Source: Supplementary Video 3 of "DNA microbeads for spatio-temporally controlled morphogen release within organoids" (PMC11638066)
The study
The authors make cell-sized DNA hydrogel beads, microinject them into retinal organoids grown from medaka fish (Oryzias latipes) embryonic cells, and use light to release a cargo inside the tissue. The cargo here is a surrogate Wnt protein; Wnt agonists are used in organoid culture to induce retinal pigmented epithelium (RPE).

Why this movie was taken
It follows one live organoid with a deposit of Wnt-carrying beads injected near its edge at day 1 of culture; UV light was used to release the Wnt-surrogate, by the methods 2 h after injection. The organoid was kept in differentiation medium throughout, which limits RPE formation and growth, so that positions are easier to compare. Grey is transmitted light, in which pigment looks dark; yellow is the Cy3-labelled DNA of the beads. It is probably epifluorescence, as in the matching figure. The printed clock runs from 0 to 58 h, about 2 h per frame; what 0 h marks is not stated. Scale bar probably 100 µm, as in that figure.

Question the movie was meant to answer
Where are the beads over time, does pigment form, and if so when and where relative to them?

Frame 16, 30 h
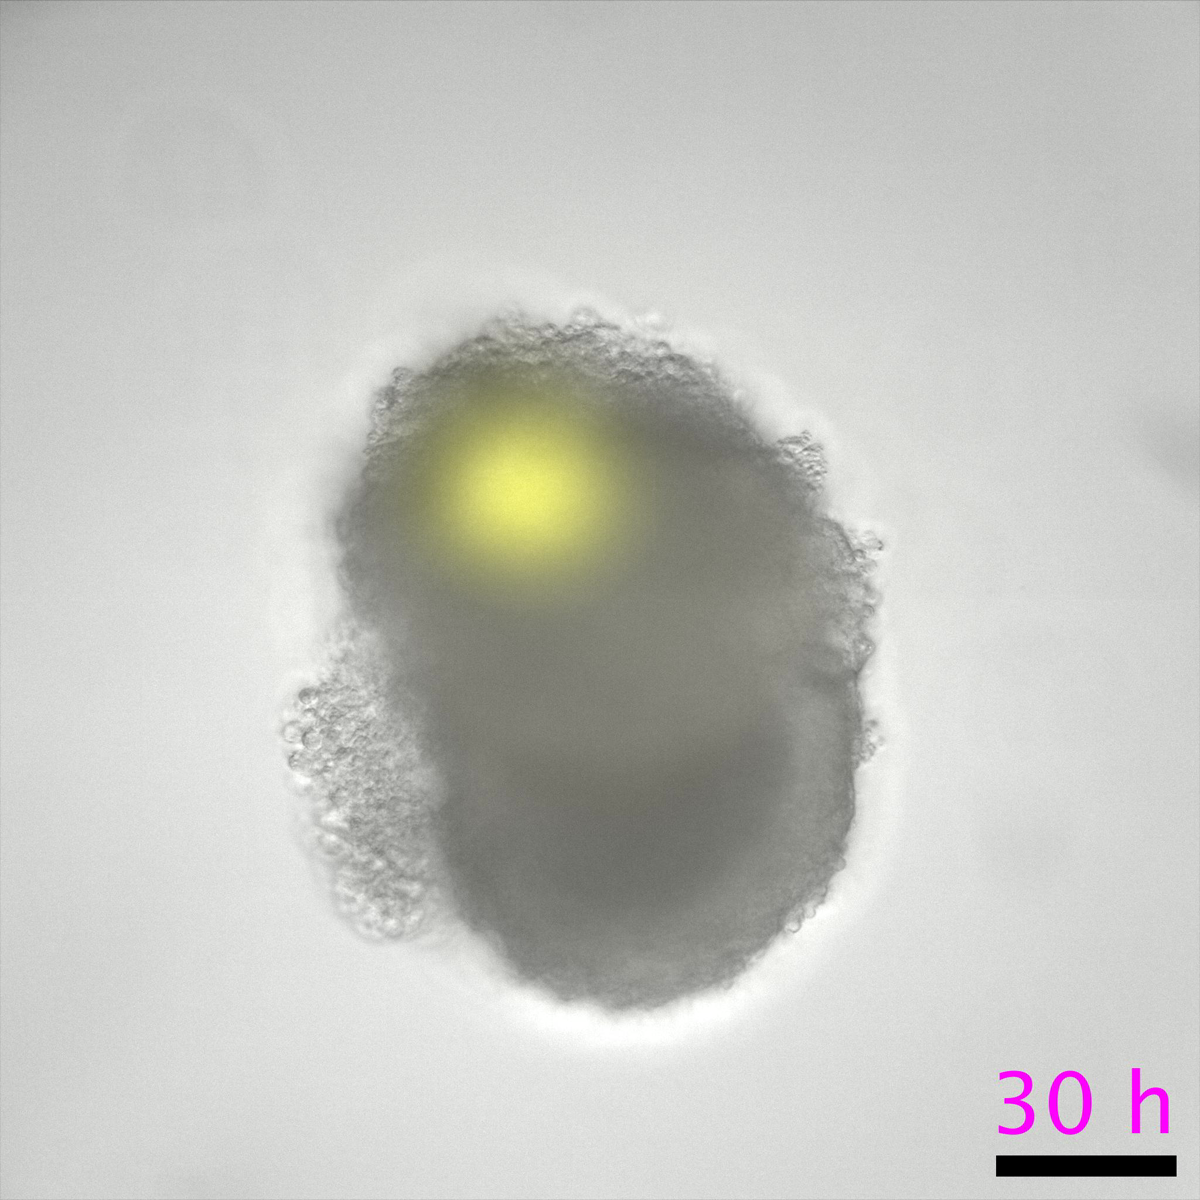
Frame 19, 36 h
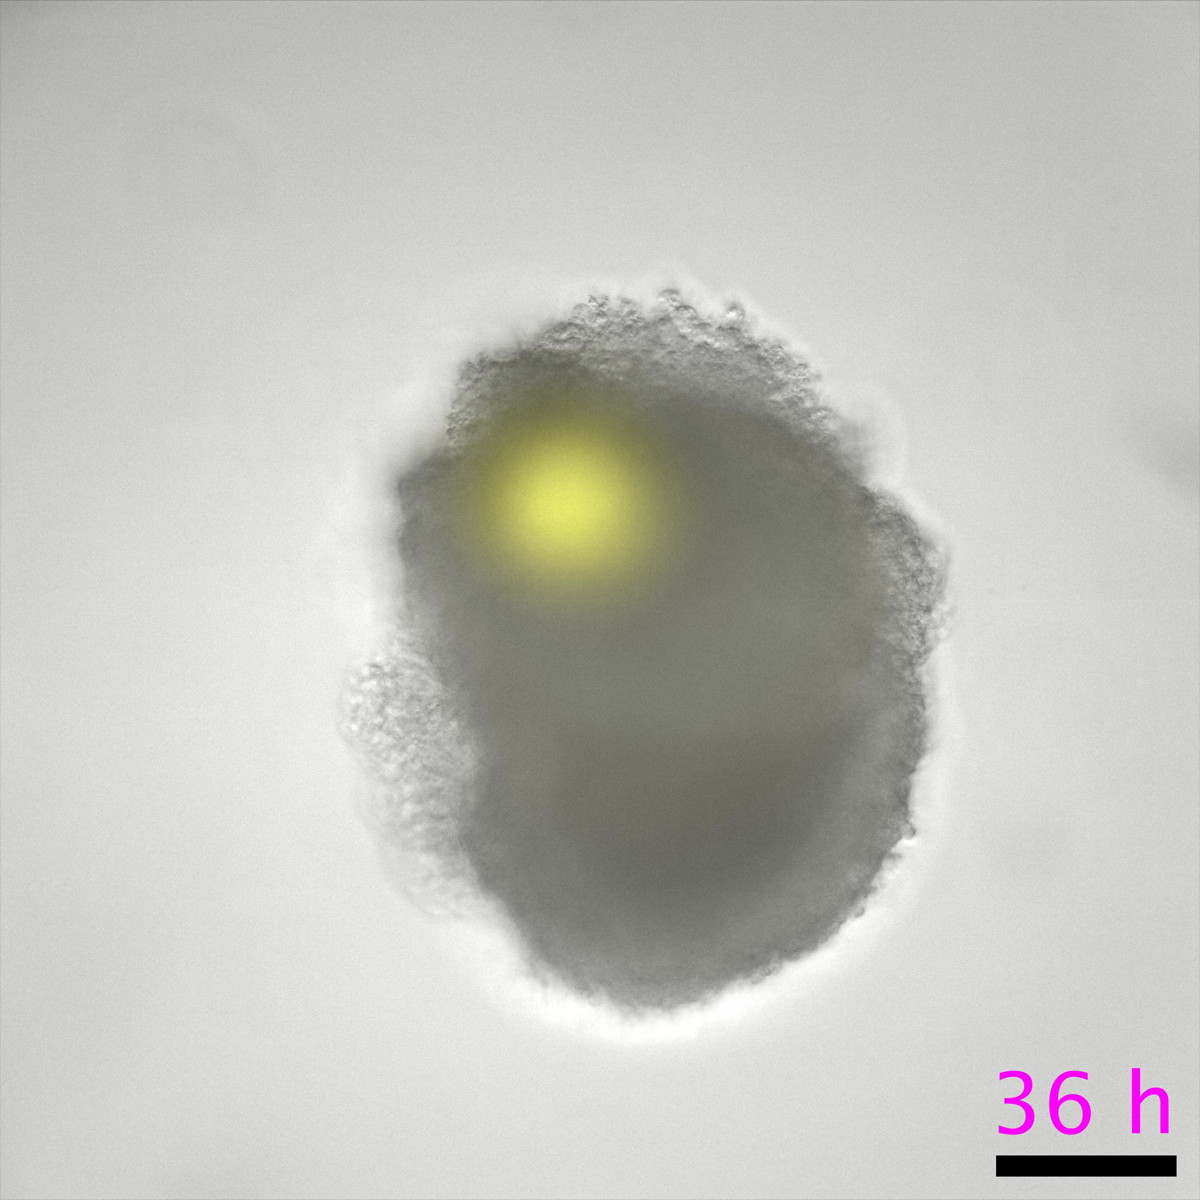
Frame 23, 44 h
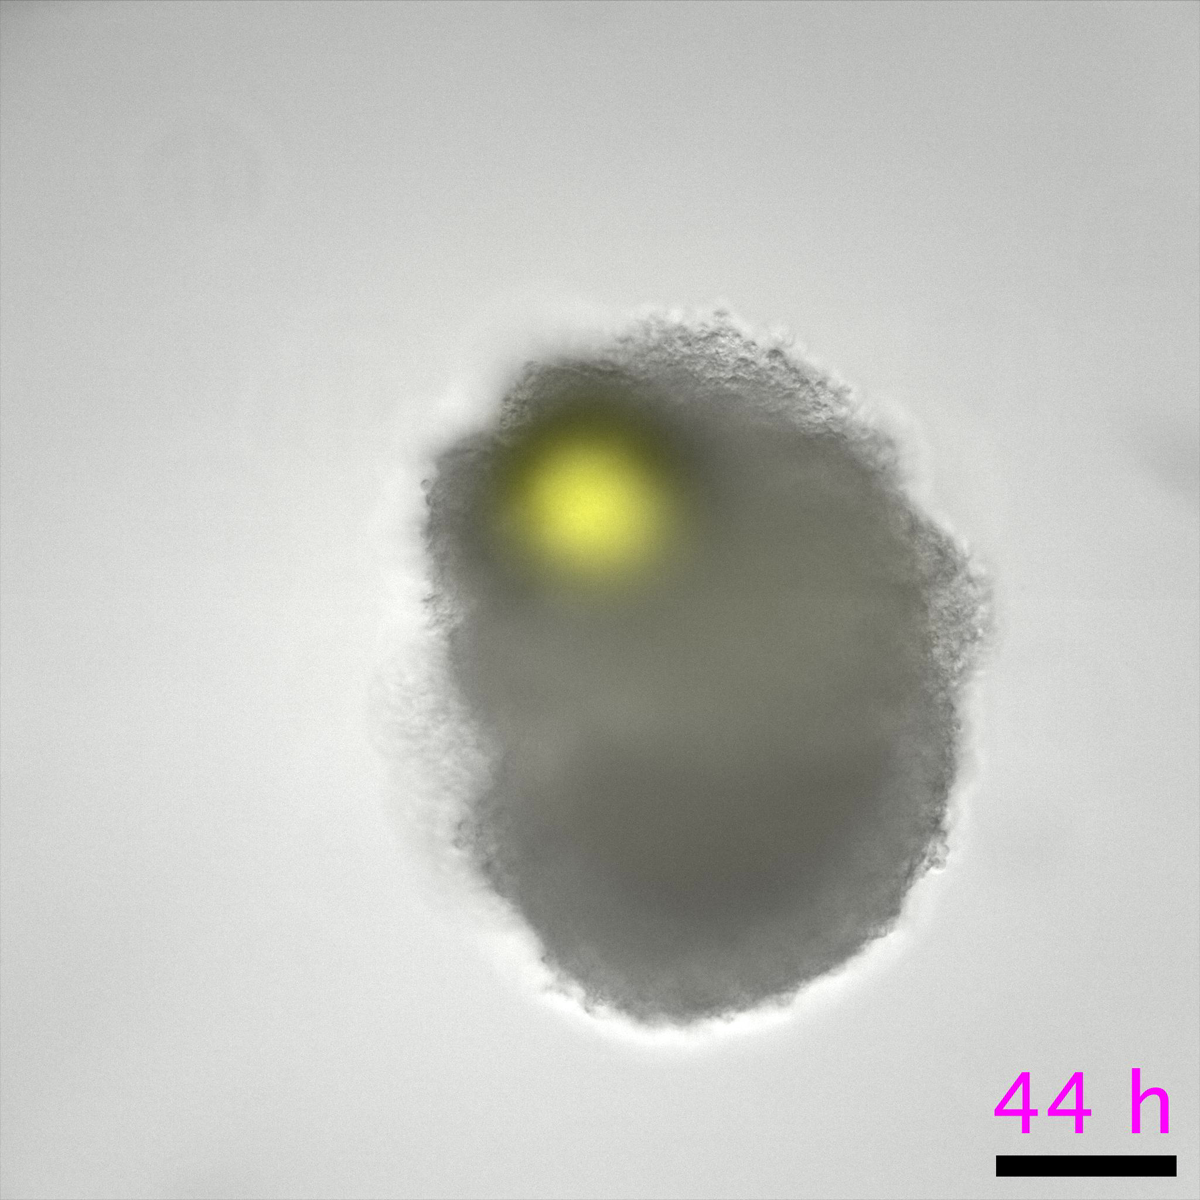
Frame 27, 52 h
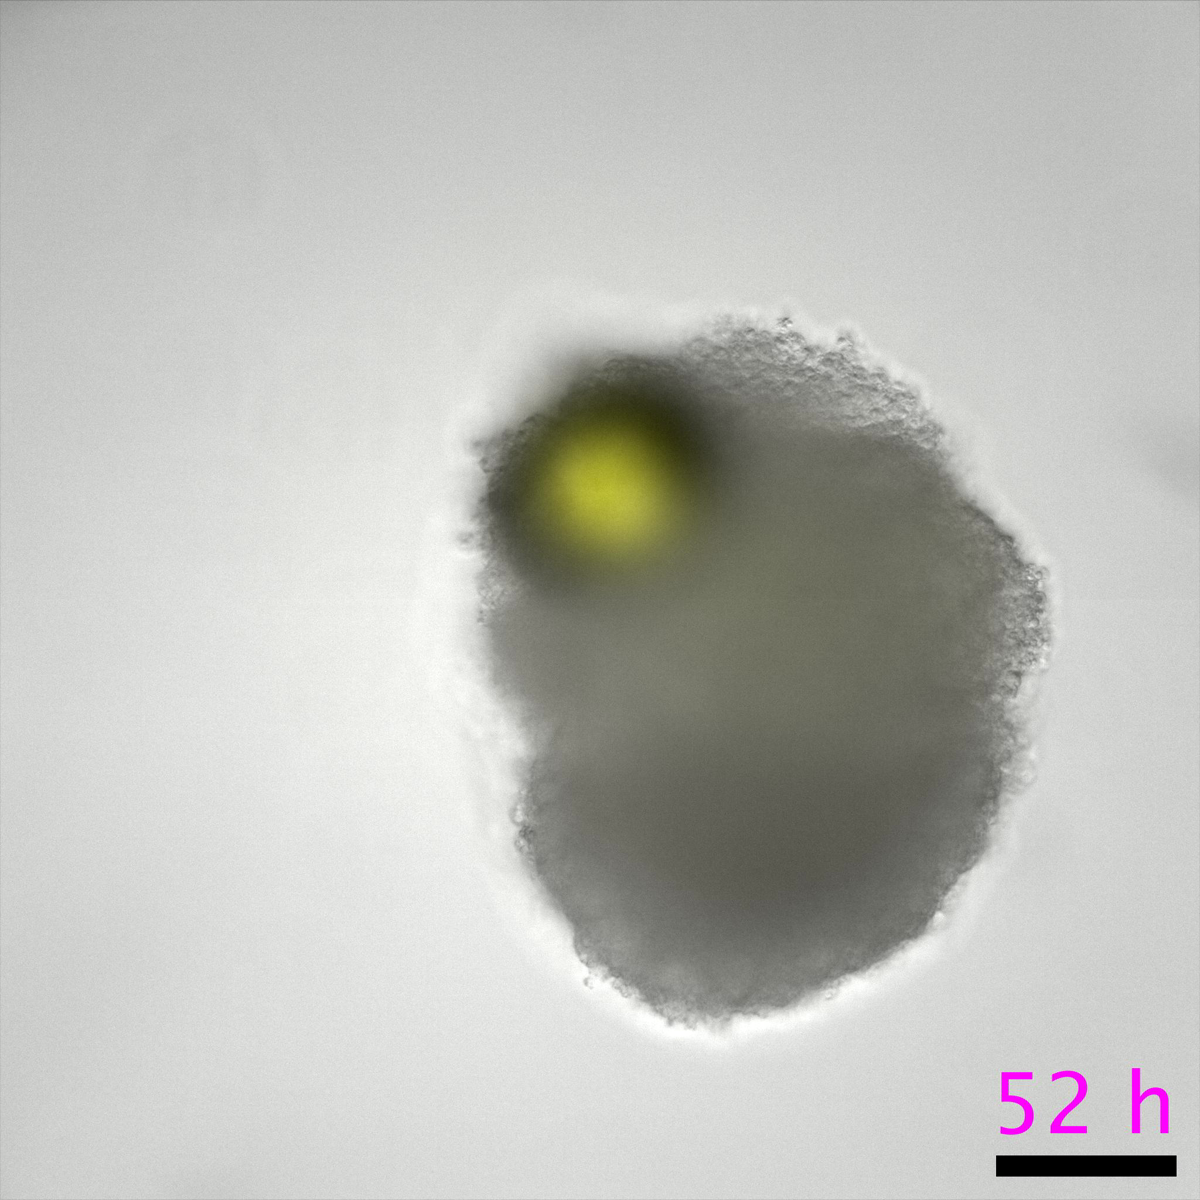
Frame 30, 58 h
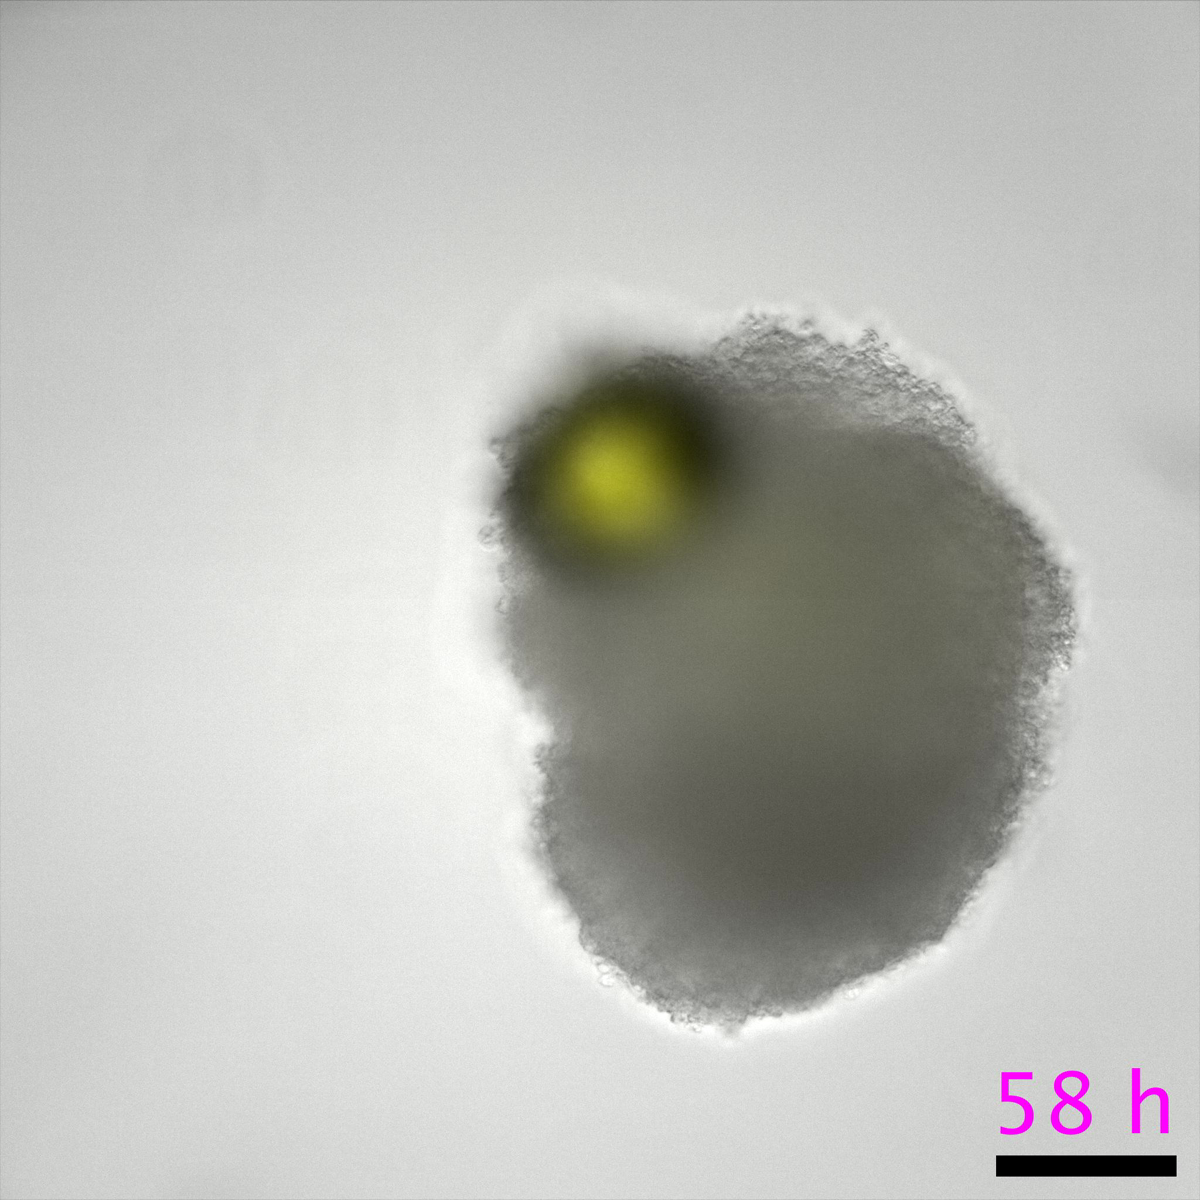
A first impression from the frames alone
Pigment may start on the embryo's own schedule rather than at a fixed delay after Wnt. Seen: a faint arc beside the beads from 32-36 h, clear darkening by 38-44 h and near black by 52 h. Known, from general medaka staging and to be verified: retinal pigment starts around stage 28, a little over 2.5 days after fertilisation. Inference: beads went in on culture day 1 and the cells come from young embryos, so if clock 0 is close to release, the arc falls at roughly that embryonic age. Wnt might then only choose which cells pigment, while an intrinsic developmental timer sets when. The unstated meaning of 0 h and the culture temperature are the main weaknesses.

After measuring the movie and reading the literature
Pigment near Wnt beads: timer or delay unresolved
In one fish eye organoid, pigment became measurable beside Wnt-carrying beads about 32-34 hours after Wnt release, loosely near the age at which embryo eyes are thought to darken, but this one release time cannot tell an age-linked timer from a fixed delay after Wnt.

The test that would separate a timer from a delay, pigment onset at several release times, cannot be run on this material. What follows rests on 1 organoid with 1 release time.

The darkening itself is real and well timed by the first reader. Compared with distant tissue in the same frame, tissue beside the beads first exceeds its baseline for good at 32 h (4 of 16 analysis settings) or 34 h (12 of 16), and back-extrapolates to 32-34 h. The darkest of up to 25 same-size discs elsewhere in each frame stays at OD 0.11-0.17 from 30 h, while the site climbs from 0.18 to 1.95. Pigment begins about 45 um from the deposit centre on the marginal side, then surrounds it. A weak sector signal at 26-28 h coincides with refocusing, so a slightly earlier start is possible.

The supplement settles two of the reader's doubts: clock 0 is right after release and the temperature was 26 C. The hour of release after seeding is still unprinted. Cells come from 6 hpf embryos, with 9 h Matrigel and release 2 h after injection. Borrowing the lab's later schedule puts release at 28-30 h and onset at about 66-70 hpf; taking day 1 as exactly 24 h puts it at 73 hpf or later. Stage 28 is 64 hpf, but that it marks retinal pigment is recalled, not verified. The age match is thus suggestive and loose.

The sister study looked like a natural test: Wnt at 23 h, RPE visible at 68 h of culture. It does not decide. If 'visible' means 20% of the final darkness here (38-39 h), ages agree; if it means half (47-48 h), delays agree better. Delivery route and medium may also differ. I therefore lowered the timer to 0.40 against 0.35 for a fixed delay.

One fact bears on both: Wnt induces RPE only on late day 1. Age therefore gates the response, but that concerns competence, not when melanin appears. It also means releases at day 1.5 or 2 might yield no pigment, so closely spaced releases would be needed.

The paper shows the pigment, its place and its need for release; pictured UV controls without Wnt have no black patch. I found no onset time there. Embryo-like timing in fish organoids and the age of Wnt-induced pigment are already published. What is left is one darkness curve and an untested question.

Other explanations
- Fixed cascade after Wnt: fate genes, then melanin, about 32-39 h to detection. For: CHIR-treated organoids show RPE-type Otx2 by day 2, and a half-maximum reading matches the sister dataset's 44 h delay. Against: earlier thresholds give a shorter delay here. 0.35.
- Both together: Wnt works only on late day 1, so age gates the response and release time is tied to age; the two clocks are nearly inseparable in this protocol. 0.20.
- Optical effect (focus, thickening): focus jumps and general darkening exist, but distant discs stay at 0.11-0.17 while the site reaches 1.95, and the legend names it pigment. 0.03.
- UV, injection or empty-bead effect: the three day-4 UV controls without Wnt pictured in Supp. Fig. 7 (empty beads, PBS, uninjected; stated n = 25) show no black patch by eye. 0.02. That figure is not a time-lapse and does not test timing.

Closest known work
Nearest: PMC12843511 (opened): 988 medaka retinal organoids, Wnt-surrogate in the medium at 23 h, controls untreated, 26 C, same imaging machine; RPE apparent about 44 h into imaging = 68 h of development. Same system and a published onset age. Differs: Wnt in medium, single Wnt time, no beads; no age-versus-delay test in the passages read.
PMC8275126 (opened): fish organoids follow in vivo, species-specific timing; Rx3 2-3 h late; CHIR from day 1 pigments 13 of 13 by day 4, no significant pigment in 88 untreated. States the timer principle, not for pigment onset.
PMC3169016 (opened): stage 28 = 64 h; nothing on pigment in passages returned.
PMC6405165, PMC5012308 (opened): no usable onset time.
PMC11638066: source, opened.
Left as new: a pigment-darkness time course for one bead-released organoid. The timing principle is not new.

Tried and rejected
- Age-versus-delay comparison with PMC12843511: threshold-dependent, so not used as support. My first draft leaned on it too strongly.
- Absolute grey: all tissue darkens.
- Fixed sectors: the marginal ones reach outside the organoid before about 24 h.
- Dating from Cy3 loss: saturation and focus vary.
- Frames before 10 h as baseline: uneven tissue.
- Other movies: too short.
- Open text tying stage 28 to retinal pigment: not found; a last search was refused because none were left.

